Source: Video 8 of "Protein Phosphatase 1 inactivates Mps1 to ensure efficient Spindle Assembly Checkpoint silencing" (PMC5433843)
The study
The spindle assembly checkpoint (SAC) holds back anaphase until all chromosomes are attached to spindle microtubules, and Mps1 kinase acts upstream in it. Using Drosophila S2 cells and in vitro assays, the authors ask how Mps1 is controlled during mitosis and whether the phosphatase PP1 has a part in it.

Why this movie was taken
It shows cells expressing Mps1 with two residues of a predicted PP1-docking motif changed to alanine (K231A/F234A), for comparison with cells expressing wild-type Mps1. Green is EGFP-Mps1 K231A/F234A, expressed under the Mps1 cis-regulatory region; red is mCherry-α-Tubulin (microtubules). Single panel, spinning disk confocal, 25°C. Each frame is a maximum intensity projection of a z stack (0.8 µm steps) covering the cell, one every 5 min; the printed clock runs from -15 to 690 min, with 0 at nuclear envelope breakdown. More than one cell is in view; the caption does not say which the clock refers to. No scale bar is given.

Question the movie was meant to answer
How does mitosis proceed, and with what timing, in cells expressing this Mps1 mutant?

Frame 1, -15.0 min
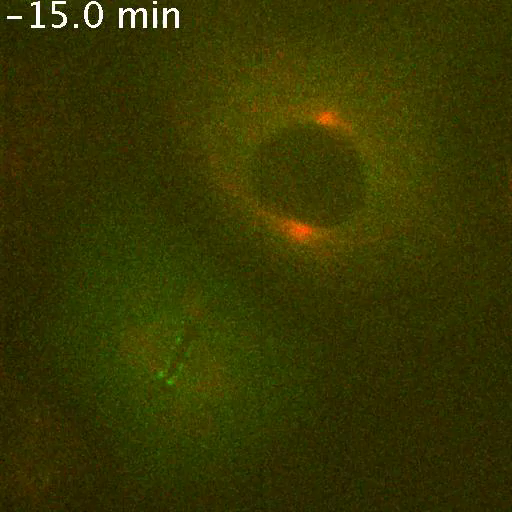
These Drosophila S2 cells divide under the spindle assembly checkpoint. Normally, Mps1 gathers on kinetochores that lack microtubules and phosphorylates checkpoint proteins there. This promotes assembly of an inhibitor of the APC/C, so cyclin B and securin persist and anaphase waits. As kinetochores attach, Mps1 leaves or is silenced and phosphatases such as PP1 reverse its phosphorylations. Here Mps1 carries a mutated predicted PP1-docking motif, so the movie asks whether losing that contact changes how long the checkpoint holds.

Two cells are at different stages. One is in prophase: its two centrosomes have separated to opposite sides of the nucleus and nucleate microtubules, seen as tubulin foci with fibres running along the nuclear surface. The nucleus still excludes tubulin and Mps1, so its envelope is a working barrier, and no kinetochore Mps1 is visible. The clock probably refers to this cell.

Its neighbour is already in mitosis. Mutant Mps1 dots line both faces of a narrow, protein-excluding bar, most simply sister kinetochores flanking a metaphase plate, with faint tubulin on either side suggesting two half-spindles. The mutant can therefore reach kinetochores, and some remains on apparently aligned chromosomes. How long this cell has been in mitosis is unknown.

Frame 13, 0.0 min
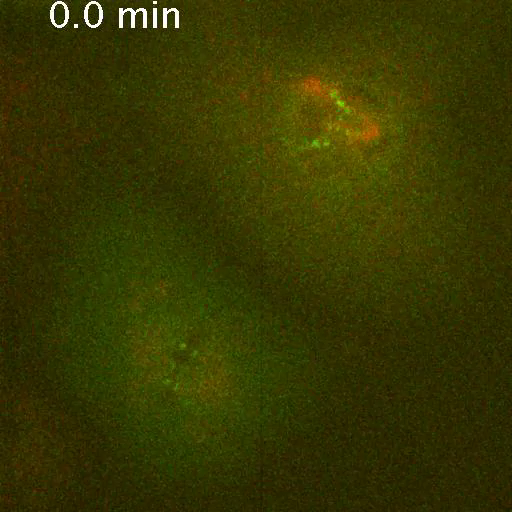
The upper cell enters prometaphase, and its unattached kinetochores load mutant Mps1. Its nuclear envelope first becomes permeable: by -5 min nuclear tubulin matches the cytoplasm while the Mps1 signal there is still low, so entry may be selective or only partial. By 0 min the nuclear boundary is gone and bright Mps1 dots mark the kinetochores, confirming that the clock follows this cell. Losing the predicted PP1-docking motif therefore does not prevent prompt recruitment. The checkpoint is probably now signalling, though no downstream output is labelled. Both centrosomes lie to one side of the chromosomes; some kinetochores sit between them and others well off that axis, as expected before capture and congression.

The neighbour shows no anaphase: its tubulin masses still flank the chromosomes. Its Mps1 dots persist but have dimmed by about a third since -15 min, so Mps1 may already be leaving its kinetochores. They also lose their neat double row, and the protein-excluding bar becomes shorter and rounder. The plate may have tilted, which could also weaken the dots, or some chromosomes may have slipped out of alignment; this projection cannot separate these.

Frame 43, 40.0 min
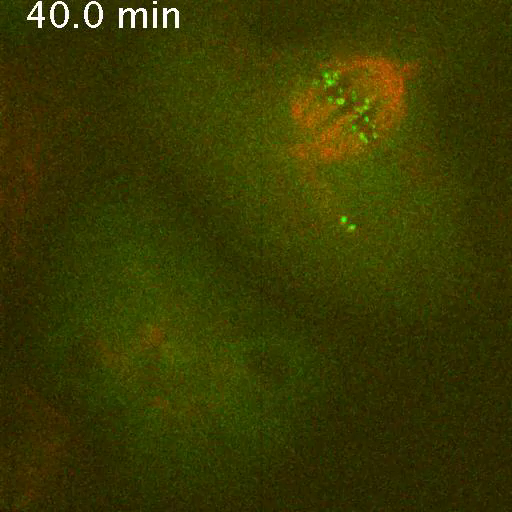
The upper cell is still in mitosis 40 min after nuclear envelope breakdown, and its checkpoint has good reason to stay on. By 5 min its microtubules had built a spindle, which passed through a three-cornered shape before becoming bipolar by 25 min. S2 cells often have extra centrosomes that they cluster, so this may be pole clustering. By 35 min most chromosomes have congressed into a plate, but one sister-kinetochore pair lies well outside the spindle with bright Mps1 on both sisters. At 30 min a thin microtubule fibre runs from one spindle pole to this pair, so it is probably held by one pole or contacted only along its side, without the two-sided pull that would bring it in. The pair then moves farther out; the fibre is lost at 35 min and only a faint strand points to the pair at 40 min. Mutant Mps1 also stays on the plate's kinetochores, suggesting incomplete removal or unstable attachments. The stray chromosome alone could explain the delay, so it cannot yet be blamed on the mutation.

The neighbour loses its Mps1 dots by 15 min, then enters anaphase: its chromatin bar is gone and its tubulin foci have moved apart at 20 min. By 25–30 min a long tubulin bundle crosses the elongated cell, fitting a central spindle, and protein-excluding chromatin patches are clear near its ends by 35 min.

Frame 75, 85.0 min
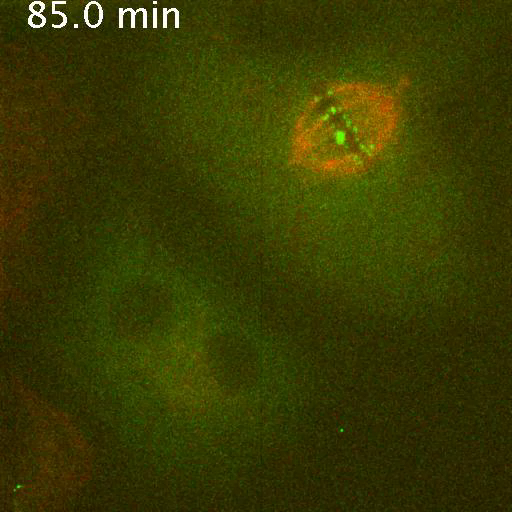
The upper cell gathers its last visible stray chromosome yet still does not enter anaphase, so that chromosome alone no longer explains the delay. Its Mps1-bright sister pair has moved close to the spindle by 45 min and is no longer separate by 50 min, probably after capture and congression. For the next 35 min the spindle stays bipolar, with mutant Mps1 dots on both sides of a compact chromatin plate and nearly as bright as in prometaphase until 80 min. Persistent kinetochore Mps1 could keep the checkpoint active, as expected if PP1 docking helps silence or release it, but subtle attachment errors would look similar. Retention is not peculiar to the mutant: in a companion movie, wild-type Mps1 also stays on an aligned plate for about an hour.

From 75 min one much brighter Mps1 focus appears at the plate. Most other kinetochores look dimmer at 85 min, but only in this one frame, so focus could explain that. The bright focus may be a kinetochore that lost attachment, or clustered kinetochores or an aggregate.

The neighbour now has two round zones excluding Mps1 and tubulin, with tubulin between them: re-formed nuclei, confirming mitotic exit. The mutant therefore does not make arrest inevitable.

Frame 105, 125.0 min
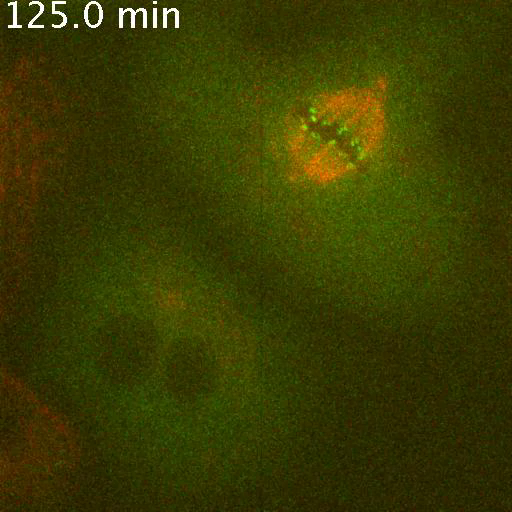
The upper cell holds in metaphase for another 40 min, now 125 min after nuclear envelope breakdown, and begins to lose Mps1 slowly from its aligned kinetochores. Microtubule bundles reach the plate from both poles, so most chromosomes are probably bioriented. Mutant Mps1 dots remain on both faces, but after staying bright to about 100 min they weaken step by step, losing roughly a third of their signal by 125 min. Cytoplasmic Mps1 does not fall, so bleaching does not explain this. The very bright focus becomes a small group of dots and no longer stands out by 105 min. That argues against a stable aggregate and fits clustered kinetochores or one that reattached. Since anaphase still does not follow, that focus alone cannot explain the delay. The Mps1 that remains, if kept active without PP1 docking, could sustain the checkpoint, although Mps1 activity and attachment quality are not measured.

In the neighbour, the two re-formed nuclei come together by 105 min and stay close within what looks like one cytoplasm, with tubulin moved from between them to one side. It has probably become binucleate through failed cytokinesis, unless two daughters overlap in projection.

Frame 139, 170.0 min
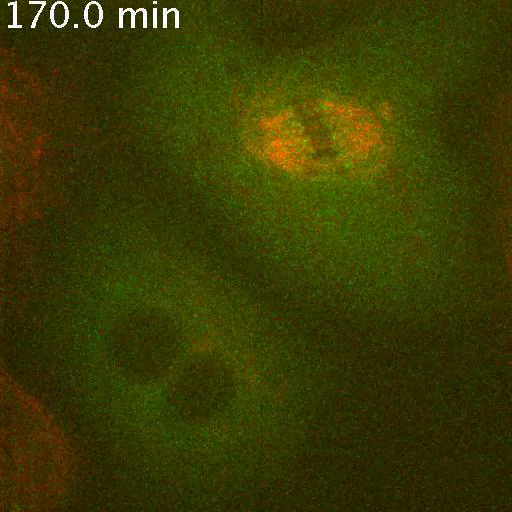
The upper cell finally clears most mutant Mps1 from its kinetochores, yet its chromosomes still show no clear sister separation at 170 min. The slow fading continues: the dots keep about half their early signal at 135 min, drop fastest between 135 and 140 min, and hold about a quarter at 145–155 min, when one focus at the plate edge stays brighter. By 165 min they barely rise above the spindle background. Spindle fibres are still sharp then and cytoplasmic Mps1 persists, so defocus or bleaching is unlikely to explain the loss. Mps1 can therefore leave without its predicted PP1-docking motif, and its gradual loss suggests kinetochores silence one after another or each releases Mps1 slowly as attachments mature.

The neighbour lost its dots shortly before exiting, so this cell may be nearing anaphase. Alternatively, mutant Mps1 that stays active in the cytoplasm could prolong inhibition of the APC/C; neither activity is measured. By 170 min the plate is broader and less crisp, which could be early separation or tilting as the spindle rotates.

The neighbour's paired nuclei enlarge, consistent with continuing interphase import.

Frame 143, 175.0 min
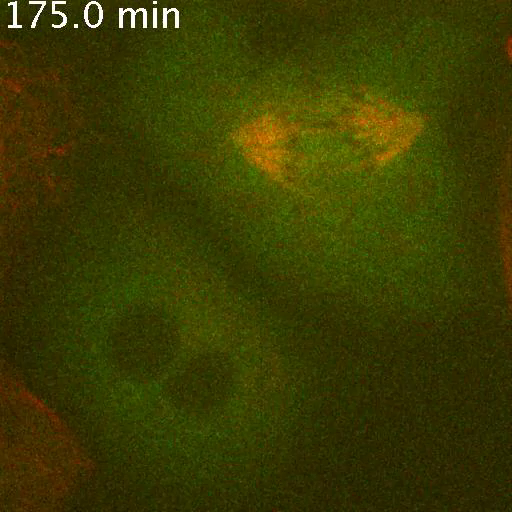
The upper cell enters anaphase between 170 and 175 min, so its checkpoint has finally released the APC/C. Probably securin and cyclin B have been degraded and separase has cut the cohesin holding sisters together. The single plate is gone: protein-excluding chromatin now lies in two ragged zones facing opposite poles, and cytoplasm containing Mps1 fills the space between them. The half-spindles have become compact, as expected when kinetochore fibres shorten (anaphase A), and the poles are clearly farther apart, which shows spindle elongation (anaphase B). A thin dark strand among interpolar microtubules could be a trailing chromosome arm, but chromatin is unlabelled.

A few faint Mps1 dots still flanked the plate at 170 min; none is clear now. Anaphase comes about 35–40 min after kinetochore Mps1 fell to half and roughly 10 min after it became barely detectable, so the mutant fits delayed rather than permanently blocked checkpoint silencing. In the companion wild-type movies the timed cells reach anaphase at about 98–108 min, also after Mps1 has gone from the plate. This cell is therefore about 65–75 min slower than those two, too few to assign the difference to lost PP1 docking. The neighbour remains binucleate-looking.

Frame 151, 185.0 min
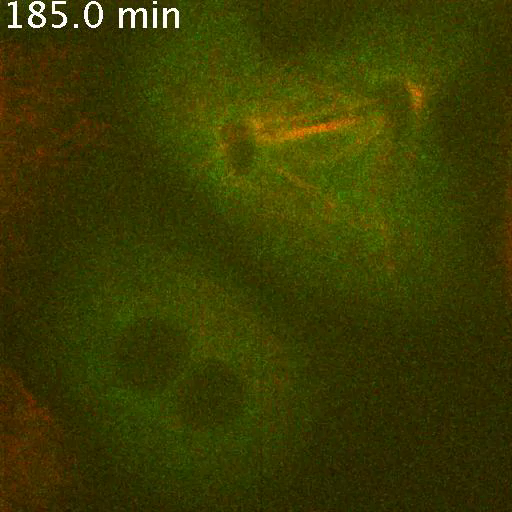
The upper cell passes from anaphase to late anaphase or telophase within 10 min, so exit is fast once its long-delayed checkpoint releases. By 180 min the half-spindles have opened into arcs around chromatin close to the poles, with thin fibres spanning the gap. By 185 min each chromatin set is a compact zone excluding tubulin and Mps1, with only a small tubulin cap behind one set. The poles move only slightly farther apart, so most of the elongation came earlier.

Tubulin now concentrates in a bundle between the two sets, fitting assembly of a central spindle. As CDK1 activity falls, crosslinkers such as Feo (the fly PRC1) normally bundle interpolar microtubules; none is labelled here. Other fibres reach into the broad cytoplasm and could help position a furrow, but no clear ingression is visible.

Mutant Mps1 forms no kinetochore dots, giving no sign of renewed recruitment. The neighbour remains binucleate-looking.

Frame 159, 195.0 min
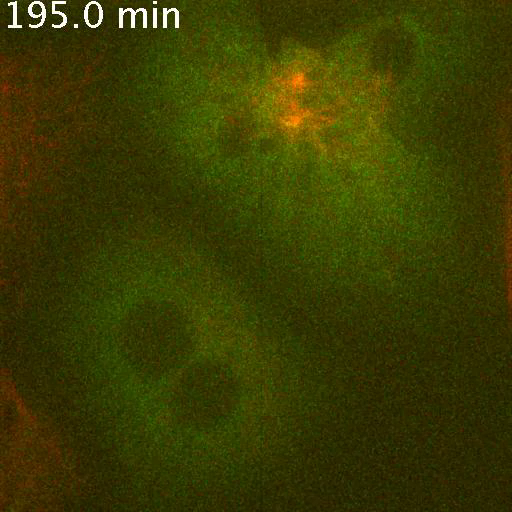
The upper cell dismantles its spindle and begins rebuilding interphase nuclei, but it shows no sign of dividing its cytoplasm. The bundle between the chromatin sets does not mature into a compact midbody. By 190 min it is replaced by two tubulin foci joined by bowed fibres, both on the inner side of the nuclei. By 195 min the foci have drawn closer together, with short fibres radiating from them. They are probably centrosomes or other organizing centres that moved inward, although remnants of a collapsed central spindle could look similar.

The chromatin zones become rounder, as expected during decondensation and nuclear envelope re-formation, and still exclude mutant Mps1. A small separate dark zone beside one nucleus may be a micronucleus, perhaps from a chromosome that lagged, but DNA is unlabelled. No furrow is clear and cytoplasm still appears to span the nuclei, so this cell may become binucleate like its neighbour, which is essentially unchanged. It is too early to call cytokinesis failed or link this to the mutation.

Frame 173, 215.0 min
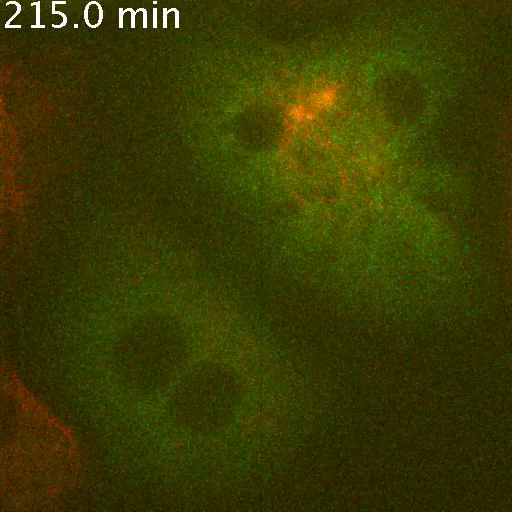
The upper cell rebuilds interphase nuclei and a shared microtubule array, still without visibly dividing its cytoplasm. Both nuclei become rounder, larger and sharper-edged by 215 min and move somewhat closer together, as expected when re-formed envelopes resume import, yet they still exclude mutant Mps1. The small dark zone beside one nucleus is no longer separate, so a micronucleus remains unproven.

The two tubulin foci stay compact through 210 min while a separate fibre bundle lies beside them and then frays. This favours centrosomes or other organizing centres over central-spindle remnants for the foci; the bundle is the likelier remnant. By 215 min the foci nearly meet and loosen, and thin fibres curve through the cytoplasm. In other work, S2 centrosomes largely stop nucleating microtubules in interphase, so this may be the start of that switch.

No furrow or midbody separates the nuclei 40 min after anaphase, so binucleation is increasingly likely. Its cause, including any role for the mutation, remains open. The neighbour is unchanged.

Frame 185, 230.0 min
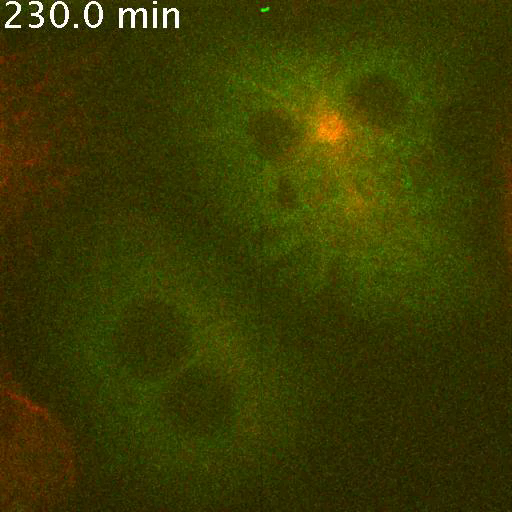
The upper cell gathers its two microtubule-organizing centres into one and draws both nuclei toward it, repeating the neighbour's route to paired nuclei. The tubulin foci are still distinct at 220 min, fuse into a short bar by 225 min and form a single round focus between the nuclei by 230 min. The gap between the nuclei shrinks over the same period. Dynein pulling on microtubules from the shared focus could do this, but motors are unlabelled, and loss of the central-spindle remnant holding them apart could also contribute.

The curved fibres in the cytoplasm fade while the focus stays bright, so the interphase shutdown of centrosomes suggested earlier is not yet evident. The nuclei keep enlarging and excluding mutant Mps1. A small dark zone reappears below one nucleus, which could be a micronucleus or a vacuole.

With nuclei converging and no furrow 55 min after anaphase, failed cytokinesis is now the most likely outcome. The neighbour is unchanged.

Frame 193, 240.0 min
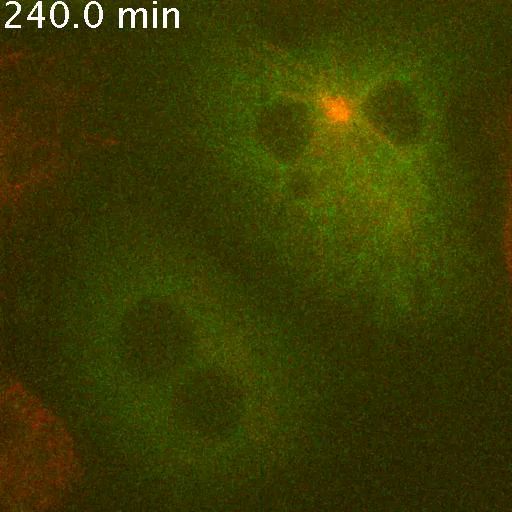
The upper cell keeps its two nuclei tethered around one shared microtubule-organizing centre, but their convergence stalls. The distance between nuclear centres barely changes after 230 min, and the remaining narrowing of the gap comes mostly from nuclear growth, probably driven by continuing import. The tubulin focus becomes more compact and moves from one side of the line joining the nuclei to the other. Short fibres run from it along both nuclear surfaces, and one nucleus tapers toward it by 240 min. This suggests a mechanical link, perhaps dynein at the nuclear envelope, although force and motors are not measured.

The focus still nucleates or holds microtubules 65 min after anaphase, while the last tubulin-rich patch in the cytoplasm disperses, probably the end of the spindle remnant.

The small protein-excluding zone persists through 240 min but fades and does not grow like the nuclei, so micronucleus and vacuole both remain possible. No furrow has formed, and mutant Mps1 stays cytoplasmic. The neighbour is unchanged.

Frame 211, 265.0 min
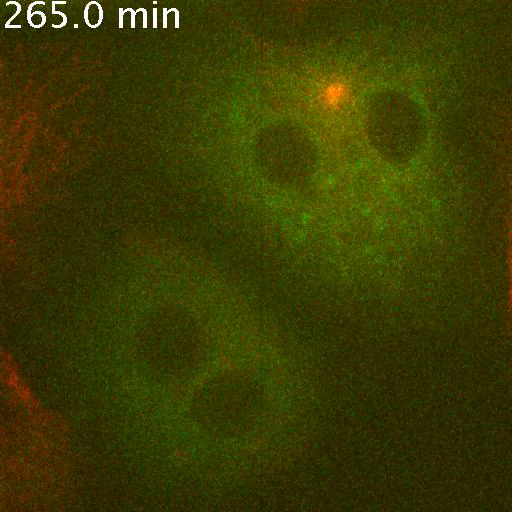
The upper cell loosens the link between its nuclei and the shared microtubule-organizing centre. By 265 min the focus no longer lies almost between the nuclei but most of a nuclear diameter to one side of the line joining them. Both moved: the nuclei shift first, up to about 250 min, and then the focus travels the other way by a similar distance. The spacing between the nuclei barely changes. The nucleus that tapered toward the focus becomes a smooth oval, and the fibres along the nuclear surfaces fade, leaving a compact tubulin spot with a diffuse haze. This weakens the idea of a persistent tether and fits the interphase decline in centrosomal nucleation, now visible 90 min after anaphase, although the focus is still bright.

The small protein-excluding zone shrinks, sits against the nearer nucleus by 260 min and is gone by 265 min. A vacuole that collapsed or a micronucleus that moved behind or joined the nucleus would look the same.

Mutant Mps1 stays outside the nuclei, becoming slightly patchy in the cytoplasm, for unknown reasons. There is still no furrow, so the cell remains binucleate-looking, as does its neighbour.

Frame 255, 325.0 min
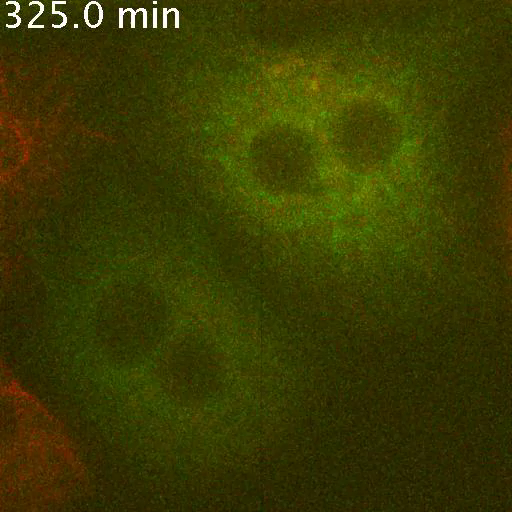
The upper cell shuts down its microtubule-organizing centre, completing the interphase switch that had seemed slow. The compact tubulin focus frays by 275 min, is much weaker by 285 min and has essentially dispersed by 295 min, about 2 h after anaphase, leaving only small, changing specks. Centrosomes probably lose the pericentriolar material that nucleates microtubules, although movement out of the imaged depth could contribute.

Its nuclei resume their approach as the focus fades: about two thirds of the movement falls between 265 and 285 min, and the rest continues after the focus has dispersed. They are closest at 315–325 min but still separated by a gap of somewhat less than half a nuclear diameter. The last part of this convergence therefore does not need a prominent shared focus; residual cytoplasmic microtubules, actin or a change in cell shape could drive it. The earlier part could follow from microtubules around the focus letting go.

The small protein-excluding zone was not permanently gone: a dim bulge appears against the nearer nucleus at 275–285 min, and that nucleus has a blunt extension there at 325 min. This makes a micronucleus pressed against it, or a nuclear lobe, more plausible than a collapsed vacuole.

Mutant Mps1 remains cytoplasmic. Both cells still look binucleate, with no sign of a new mitosis.

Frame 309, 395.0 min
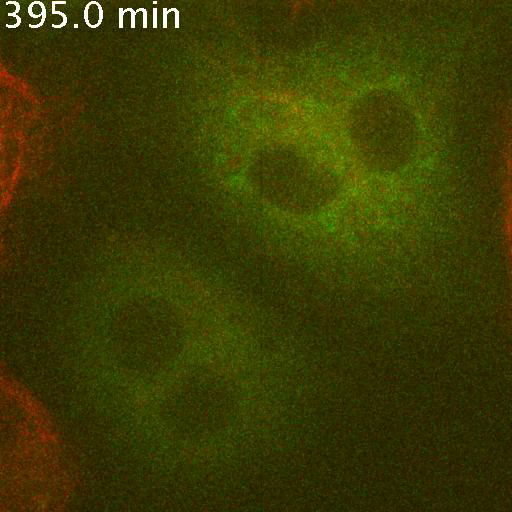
Both cells stay in interphase, 220 min after the upper cell entered anaphase, with intact nuclei that still exclude mutant Mps1. No tubulin focus returns and no kinetochore dots form, so neither is visibly preparing another mitosis. A cell at the edge of the field still shows clear curved microtubules, so imaging loss alone is unlikely to explain the missing focus in the upper cell, although that neighbour contains more tubulin label.

The upper cell's nuclei do not complete their approach. They part again by about 345 min, then keep roughly the same spacing while their shared axis tilts. The earlier convergence was therefore reversible, suggesting loosely held nuclei shifted by cytoplasmic or cell-shape forces. The nuclei in the other binucleate-looking cell also drift slightly apart.

In the upper cell, the nucleus with the blunt extension becomes a smooth, elongated oval by 385–395 min. This favours a nuclear lobe, though an overlapping micronucleus remains possible. Cytoplasmic Mps1 stays patchy, with some patches near the nuclear rim, for unknown reasons.

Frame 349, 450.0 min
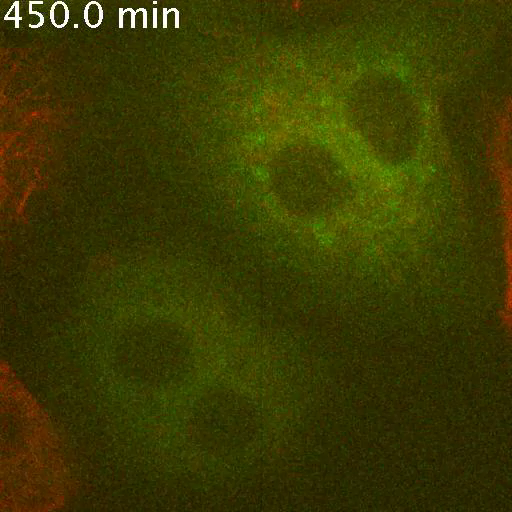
Both cells remain in interphase, now 275 min after the upper cell entered anaphase. Their nuclei still exclude mutant Mps1, and no centrosomal tubulin focus or kinetochore dots return.

The upper cell is changing shape rather than cell-cycle state. Its margin beside one nucleus becomes a sharper, nearly straight edge lying close to that nucleus. The nucleus lengthens roughly parallel to this edge by 450 min, while its partner rounds up and their spacing hardly changes. Cortical tension or local retraction probably deforms the nucleus, although rotation of an already oval nucleus could look similar. Mps1-containing cytoplasm runs between the two without a visible boundary, further supporting one binucleate cell.

Several patches of mutant Mps1 near the nuclei persist and become more distinct, so they are not just momentary noise. They could be protein clusters, association with membranes, or autofluorescent lysosomes; none is identified here. The neighbour's paired nuclei shift slightly but otherwise look unchanged.

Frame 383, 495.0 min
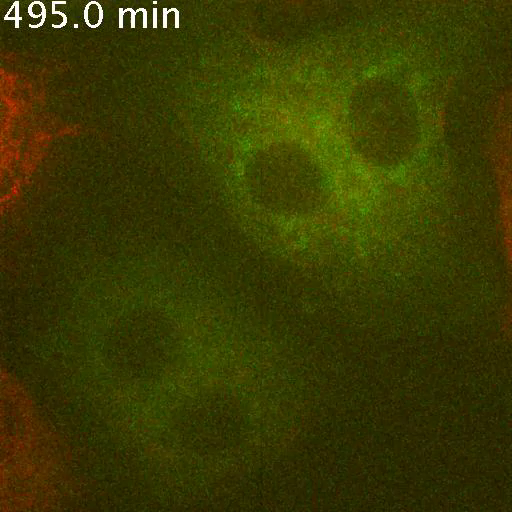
Both cells remain in interphase, now about 320 min after the upper cell entered anaphase. Their nuclei still exclude mutant Mps1, and no kinetochore dots or centrosomal tubulin foci return, so the long checkpoint delay has not been followed by a second mitotic entry.

The upper cell's elongated nucleus relaxes into a shorter, smoother oval by 480–495 min although the cell margin still runs close beside it. Edge pressure alone therefore does not explain the earlier stretching; rotation or changing cytoskeletal forces are plausible. Its partner briefly becomes angular around 465–470 min, then rounds out and drifts away, modestly widening their spacing. Mps1-containing cytoplasm still joins them, as expected for loosely held nuclei in one binucleate cell.

The patches of mutant Mps1 shift around the nuclei and none gathers into a stable structure. In contrast, a tubulin-rich cell at the field's edge extends a tapered, microtubule-containing process by 495 min, so it is still actively remodelling. The lower cell's nuclei shift together, with little change in spacing.

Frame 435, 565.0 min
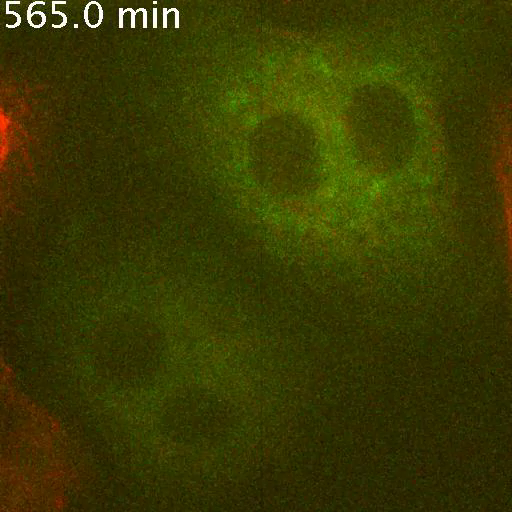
Both binucleate-looking cells stay in interphase, now 390 min after the upper cell entered anaphase. Their nuclei still exclude mutant Mps1, and neither kinetochore dots nor a centrosomal tubulin focus returns, so the checkpoint has no visible role at this stage.

The upper cell's nuclei keep shifting within shared cytoplasm. One moves until the pair lies more nearly side by side, while their spacing narrows only slightly. Both change outline on the way: one stretches obliquely around 515 min and its partner narrows near 550 min, yet the first is rounder again by 565 min. Such reversible changes fit soft nuclei pushed or rotated by cytoskeletal forces, though neither force nor rotation is resolved. Mutant Mps1 patches persist around them without settling at one site.

The tubulin-rich cell at the field's edge withdraws its tapered process by 515 min and repeatedly rearranges its microtubule bundles. Its extension was therefore transient, probably exploratory, and by 565 min less of the cell remains in view.

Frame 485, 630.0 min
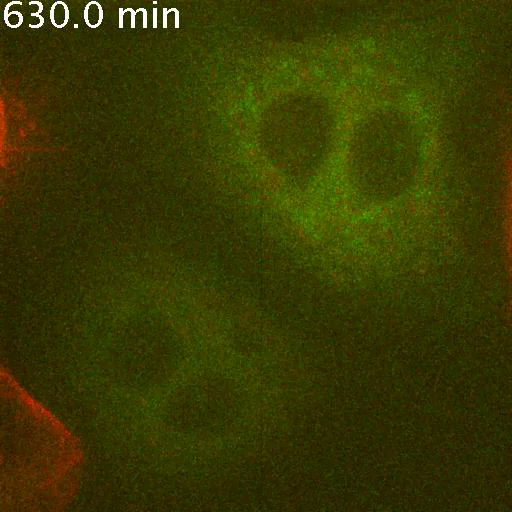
Both binucleate-looking cells remain in interphase, now 455 min after the upper cell entered anaphase. Their nuclei still exclude mutant Mps1, and no kinetochore dots or centrosomal tubulin focus returns.

The upper cell's nuclei swing gradually past the side-by-side position, reached around 595–605 min, until the axis joining them tilts the opposite way. Their spacing narrows only modestly, so they behave like a loosely coupled pair carried within shared cytoplasm, probably by cytoskeletal or cell-shape forces.

One nucleus tapers at its lower end by 605 min, shows a small rounded bulge behind a notch at 620 min, and is tapered again at 630 min. This fits a nuclear lobe or a micronucleus pressed against it, though DNA is unlabelled. The lower cell also shows a faint small protein-excluding zone beside its nuclei at 620–630 min, possibly a micronucleus or a vacuole.

A tubulin-rich cell nearby advances a corner into view, with microtubules concentrated along its margin, so it is still remodelling its shape.

